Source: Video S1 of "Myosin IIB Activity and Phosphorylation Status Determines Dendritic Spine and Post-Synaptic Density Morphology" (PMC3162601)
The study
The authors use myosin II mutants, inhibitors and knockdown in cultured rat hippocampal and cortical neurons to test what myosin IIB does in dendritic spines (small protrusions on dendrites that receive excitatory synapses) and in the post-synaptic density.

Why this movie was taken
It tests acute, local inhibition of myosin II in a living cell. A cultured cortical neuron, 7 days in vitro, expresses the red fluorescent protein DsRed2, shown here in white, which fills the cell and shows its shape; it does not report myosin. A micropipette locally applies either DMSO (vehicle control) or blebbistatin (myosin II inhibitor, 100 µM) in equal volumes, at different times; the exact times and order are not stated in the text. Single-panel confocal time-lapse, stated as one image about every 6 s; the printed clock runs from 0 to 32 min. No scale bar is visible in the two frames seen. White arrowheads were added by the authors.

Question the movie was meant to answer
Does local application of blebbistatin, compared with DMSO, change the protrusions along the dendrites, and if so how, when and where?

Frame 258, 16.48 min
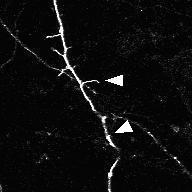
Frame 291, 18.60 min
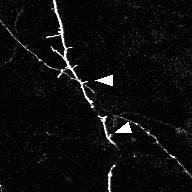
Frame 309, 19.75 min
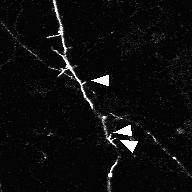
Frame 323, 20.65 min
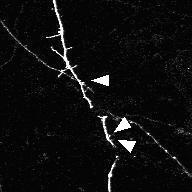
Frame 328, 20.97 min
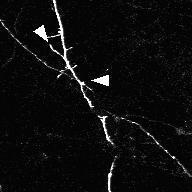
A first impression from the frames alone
The axon-like process may form a faint, shape-changing veil or side branch toward the dendrite late in the blebbistatin period. Seen: close-ups from about 16.4 min show haze just below the outgoing axon, a place that looks nearly empty early in the movie. At 25.65-26.48 it becomes a faint strand joining the axon. At 29.24-29.31 it looks more like a vertical streak, and at 31.04-32.00 like an oblique branch descending from the axon. The notes do not mention it. Known: axon shafts can make actin patches, filopodia and branches, and myosin II can affect axonal protrusion. Inference: the drug may also loosen the axon's cortex, so the response would not be purely dendritic and could bring both partners into contact. An out-of-focus crossing neurite is the main alternative. The signal is near the noise level, and the change of background at the 25.65 join may make it easier to see.

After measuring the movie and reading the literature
The faint veil is probably a visiting neurite tip
In this one movie a faint, shape-changing structure really does appear beside a nerve fibre, but it is already there before the drug is applied, and it is most likely the growing tip of a second thin fibre that approached during the control period and then slid along the first.

What cannot be tested comes first. This is one structure on one axon in one movie; its arrival fell between two recordings, there is a single focal plane, and no control shows the same tip without drug. Movies S2 and S3 (2 of 2 viewed) have no comparable event.

The structure is real. A region just below the axon exceeds its DMSO-period maximum in 100 of 100 frames of 401-500, and its mean, 10.7 grey levels, is above every one of 2750 empty patches (maximum 7.1). It passes through bulb, forked veil, vertical streak and oblique branch. The background step at frame 401 does not create it.

Its start is not caused by the drug. The movie is two clips with separate clocks, DMSO then blebbistatin. A small bulb at the axon is above the DMSO maximum in 17 of 17 frames before the first blebbistatin label, and in 0 of 200 DMSO frames. Part of that step is the axon shifting toward the region, but a measure that follows the axon still rises from 2.4-5.0 to 10-14, then dips to 4.1 before returning. The wider veil grows only later, so a drug effect on its growth is not excluded.

The likely source is a second, thinner neurite. During DMSO its visible tip advances from x=144 to about 125 while the swelling behind stays put. Three of four thresholds agree throughout, and tip position does not track shaft brightness. The speed, about 0.8 µm/min, is plausible for a growth cone (established knowledge). When the second clip opens, this neurite curves onto the axon and the bulb sits just across it. Later, both the upper strand and lower structure move outward, 119 to 136 and 115 to 124 px, while beads in the axon stay or move inward. The contact therefore slides along the shaft.

Evidence against: the two strands show no step-by-step coupling (rho 0.02) and different speeds; the last DMSO frames show no contact; the late branch looks continuous with the axon. A spontaneous or drug-promoted axon branch remains possible. Growth-cone identity, adhesion and a different parent cell are inferred. A dendritic stub may add to the late streak.

The paper describes only dendritic spines; Fig. 2A shows the structure unmarked. The nearest result I opened is mobile axon junctions, still mobile in blebbistatin, in olfactory explants. What remains is one ordinary encounter, useful as a warning that the blebbistatin clip does not begin from the same local scene as its control.

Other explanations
1. Drug-induced axonal veil or branch (~12%). For: the extended veil grows after puffs; blebbistatin increases axon branching in frog retinal axons; late branch looks continuous with the axon. Against: bulb in 17 of 17 pre-puff frames; a second neurite meets the axon at the same place.
2. Spontaneous axonal protrusion independent of the second neurite (~10%). For: early onset, no step-by-step coupling (rho 0.02), another axonal spur at x~132 in frames 1-45. Against: co-location and common outward sliding.
3. Stationary neurite entering focus, or display artefact (~6%). For: focus drifts (dendrite gap signal 58 to 6-9), unrecorded gap. Against: tip advance not tracking shaft brightness, sliding against axon beads, shape change within clip 2.
4. Dendritic protrusion as the whole explanation (~2%); as a contributor to the lower streak it is plausible: a dendrite stub at (110-118,135-142) extends toward it in 401-418.
Whether blebbistatin altered the later growth of the veil cannot be told.

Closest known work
PMC5478281 (passages opened) is nearest: olfactory axons touching or crossing zipper, junctions move, thin lateral protrusions pull neighbours; in 10 µM blebbistatin individual zippers stayed mobile although network coarsening stopped. Same: a mobile junction between two neurites, also in blebbistatin. Differs: explant shafts, not one cortical neurite tip on another shaft. Left as new: only this single instance.
PMC12321894 (opened): blebbistatin increases branch number on frog retinal axons; nearest to the first reader's interpretation.
PMC5741660 (opened): blebbistatin shrinks growth cones and removes lamellipodia; against a drug-made veil, and also awkward for a veil-shaped tip persisting in drug.
PMC7563147 (review, opened): myosin II restrains early neurite outgrowth; blebbistatin expands the growth cone peripheral domain.
PMC3049770 (abstract only): axon-dendrite filopodial contacts.
PMC3162601 (source, opened): dendritic protrusions only.

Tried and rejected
Background step as cause: rejected, signal precedes frame 401. Global drift: clip-2 shifts are about 3 px at most, against 9-17 px sliding. Transport with the axon shaft: beads at 148 and 156 move inward or stay. Brightness-driven apparent tip growth: not supported. Step-by-step coupling of upper and lower strands: tested, not found (rho 0.02). Local pull on the axon: not claimed; y at x=122 goes 114.4 to 121.1 and at x=140 122.1 to 127.8, a broad shift starting before drug. Fixed-ROI onset alone: partly contaminated by axon shift, so replaced by the axon-following measure, which keeps the effect but dips to 4.1 in 223-240. Windows with arrowheads (258-327) excluded.

